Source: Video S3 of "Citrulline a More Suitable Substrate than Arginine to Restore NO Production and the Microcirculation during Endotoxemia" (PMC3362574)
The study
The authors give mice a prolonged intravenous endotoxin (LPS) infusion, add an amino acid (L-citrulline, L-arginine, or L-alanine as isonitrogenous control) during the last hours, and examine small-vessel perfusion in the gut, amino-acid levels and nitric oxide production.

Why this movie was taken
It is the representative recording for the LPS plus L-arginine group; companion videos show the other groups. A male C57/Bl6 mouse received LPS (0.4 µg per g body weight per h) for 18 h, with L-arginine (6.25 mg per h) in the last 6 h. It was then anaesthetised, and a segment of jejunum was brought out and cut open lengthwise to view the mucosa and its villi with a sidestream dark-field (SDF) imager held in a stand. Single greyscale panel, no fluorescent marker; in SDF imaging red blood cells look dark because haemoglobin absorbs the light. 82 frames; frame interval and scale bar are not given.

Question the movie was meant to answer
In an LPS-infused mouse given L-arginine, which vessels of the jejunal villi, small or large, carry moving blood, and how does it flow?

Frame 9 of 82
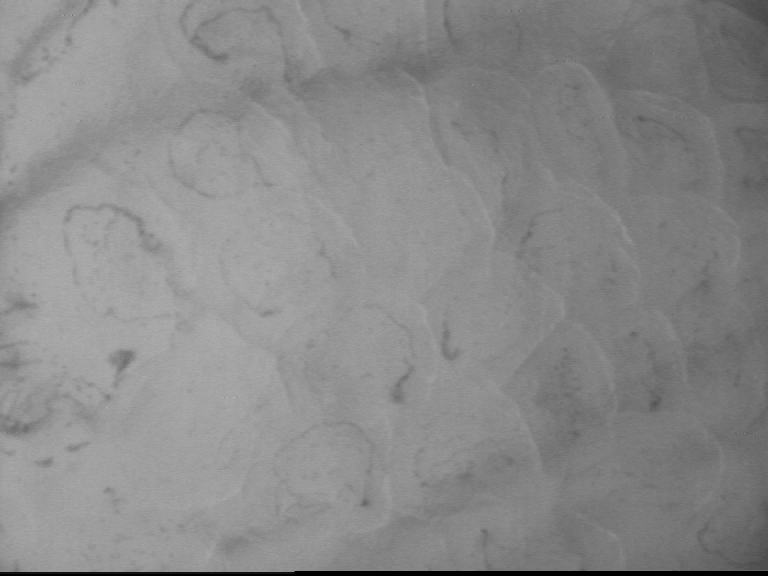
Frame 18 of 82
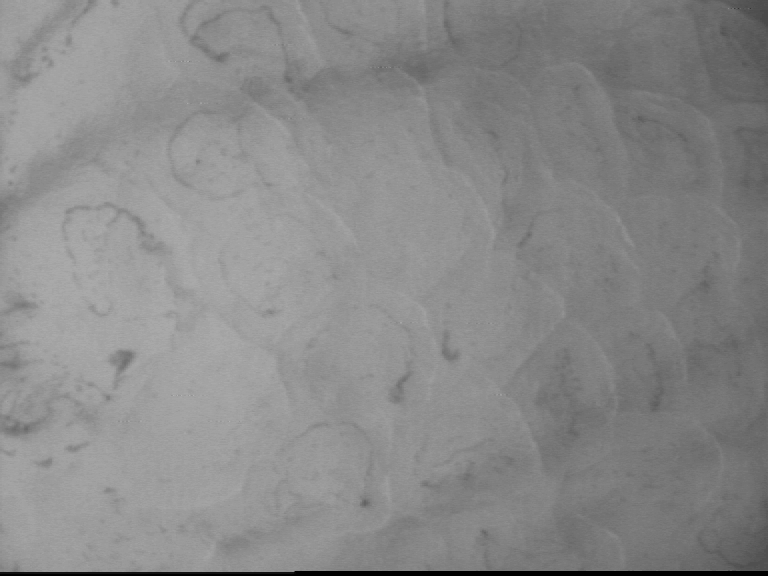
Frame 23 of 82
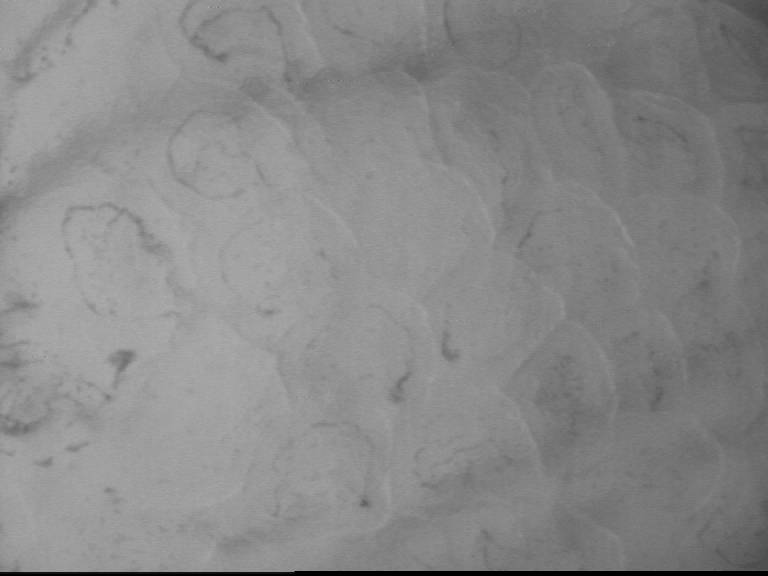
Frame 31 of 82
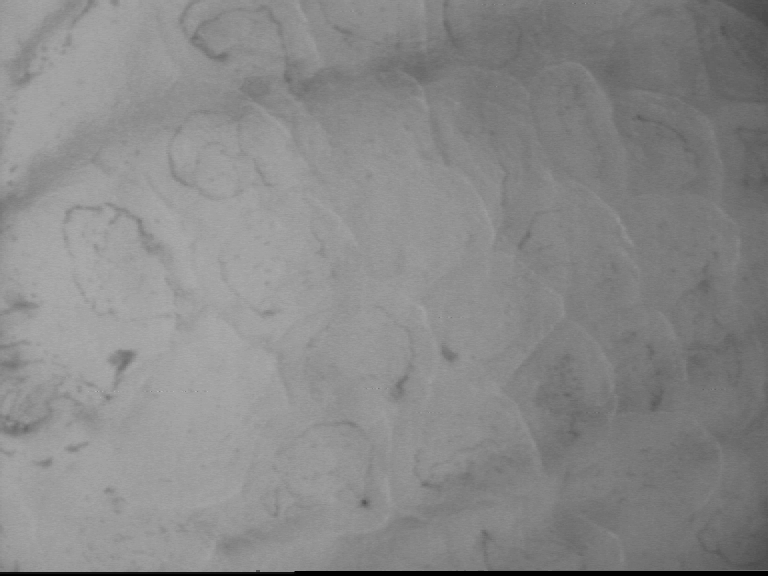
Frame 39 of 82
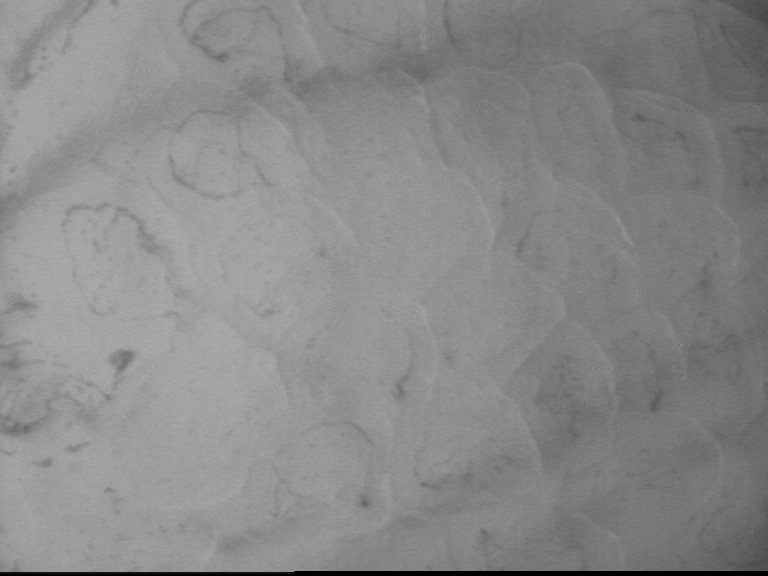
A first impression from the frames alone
Neighbouring villi stall and restart together while the loops below keep flowing. Red cells in the central arc and the comma are nearly stationary by about frames 18-26. They then advance within a few frames of each other around frames 28-31, and the comma loses its upper limb. According to the frame-by-frame notes, the loops below keep moving. The timing is shared by several villi but regional, and the villus outlines hardly shift. This fits control by a common upstream submucosal arteriole, such as vasomotion or brief constriction, better than independent plugging of each capillary bed. Breathing or a gut-wall contraction could also do it, though either might be expected to affect the loops below.

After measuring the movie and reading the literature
Blood in three neighbouring gut villi stops together
In the gut lining of one endotoxin-treated mouse given arginine, red cells in three neighbouring villi stopped for about ten frames and restarted within about two frames of each other while loops just below kept flowing; a shared vessel out of view would explain it, but a breath-like twitch came as it began, and a breath-linked pressure dip is not excluded.

What cannot be tested comes first. The movie shows no feeding or draining vessel, no breathing or pressure trace, and one event in one mouse. Four companion movies were opened and none allowed a usable comparison, because of drift or too few trackable vessels. The cause is therefore inferred, and no link to endotoxin or arginine can be drawn.

The event itself is real. Space-time plots along vessels show slanted cell tracks turning vertical and slanting again in separate villi. Of 21 tracked segments, three come to a stop, in three villi: the central arc, the comma villus and a villus to the right that the first reader did not name. They stop at frames 17-19 and restart at 28-29. A villus above and the thin vertical vessel slow and speed up at about the same time, but do not stop, and the fits there are weaker. Three segments in the loops below keep moving. The comma, a slug of packed cells, holds its darkness until frame 29 and then washes away without refilling; the knot lightens from the same moment. Frame differences are uniform, so this is not a splicing fault. The central segments were grouped after viewing the plots.

A shared vessel out of view is the best single account of the timing and the territory, at about even odds. It need not be an arteriole: blood in the arc and comma runs toward dark, wide ends that may be venules. One cycle gives no support to rhythmic vasomotion, and a plug letting go fits too.

The main challenge is breathing. The whole field twitches by about 0.2 pixel at frames 17-21, as the stop begins, and again at 57-61. S5 has two similar twitches. Outside the group, three to five of 15 segments dip and recover at the first twitch, depending on the windows, and eight of 15 at the second. A field-wide pressure dip that stops only a weakly perfused territory is thus a serious rival. Against it, the loops below do not slow at the first twitch, the stop outlasts the movement by about eight frames, and the second twitch brings no shared stop.

The paper scores intermittent flow by quadrant and counts perfused vessels; the passages read do not mention shared stalls, and Fig 3C is a still of this field. Intermittent villus flow in sepsis is known (PMC5494430), and territory-level stop and restart has been proposed for septic muscle (PMC5618077). What remains new is the timing across three villi, in one event; the search was limited.

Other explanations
1. Field-wide pressure dip, breath-linked or not, that stops only a low-pressure territory (30%). For: stop at f17-19 coincides with the twitch. By a check windows, 5 of 15 non-group segments dip and recover at least slightly (seg5, 10, 14, 15, 25); by a check windows 3 of 15 (5, 15, 25, two of them slight). Around the second twitch 8 of 15 dip and recover (seg5, 9, 10, 15, 17, 19, 25, 31), as does group seg16 (1.5, 0.5, 2.3). Against: loops below do not slow at the first twitch; at the second, seg13 and seg11 speed up and only 1 of 6 group segments dips and recovers. No non-group segment correlates positively with the group beyond circular shifts.
2. Tissue movement directly pinching vessels (10%). Against: 0.2 px, 5 frames, field-wide, nothing at release.
3. Flow steal between territories (5%). Lower-right loop seg28 runs opposite (r -0.62, beyond all circular shifts), 1 of 15 tested, uncorrected; seg23 also falls after f29, but r is -0.29 and unremarkable.
4. Independent plugging of each villus (3%). Against: stops f17-19 and restarts f28-29 in 3 of 3 stopped villi.
5. File or imaging artefact (2%). Against: cells move elsewhere in the same frames.

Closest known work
Nearest opened: PMC5494430 (passages). Pig septic shock, SDF of jejunal villi, each villus scored continuous, intermittent/sluggish or stopped. Same: intermittent or stopped villus flow in sepsis by SDF. Differs: no timing between neighbouring villi in the passages read. Left as new: the frame-by-frame timing of a shared stop in 3 villi.
PMC5618077 (opened, passages): review; impaired arteriolar control in sepsis gives micro-regional ischaemia/reperfusion in the tissue supplied, evidenced by intermittent capillary flow in septic muscle. Same: territory-level stop and restart. Differs: muscle, no villi. This already holds the first reader's idea.
PMC12472017 (opened, passages): mouse sublingual SDF with LPS, respiratory band 0.15-2 Hz in vessel diameter. Differs: site; no shared stalls in the passages read.
PMC6345695 and brain capillary-stalling papers such as PMC10495839 (not opened; abstracts): hamster muscle arterioles; stalls of brain capillaries.

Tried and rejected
Comma kymograph velocity failed (too short); replaced by its feeding limb and darkness. Companion stall search: dark ridges gave noise or drift, variance ridges gave no output, then too few trackable segments. Anti-phase steal: 1 hit of 15, not claimed. Repeat at second twitch: no shared stop. Claim of five villi acting together narrowed to three that stop, since the fourth and fifth only slow and their fits are weak. Earlier view that breathing matters little was weakened after counting dips outside the group (8 of 15 at the second twitch).

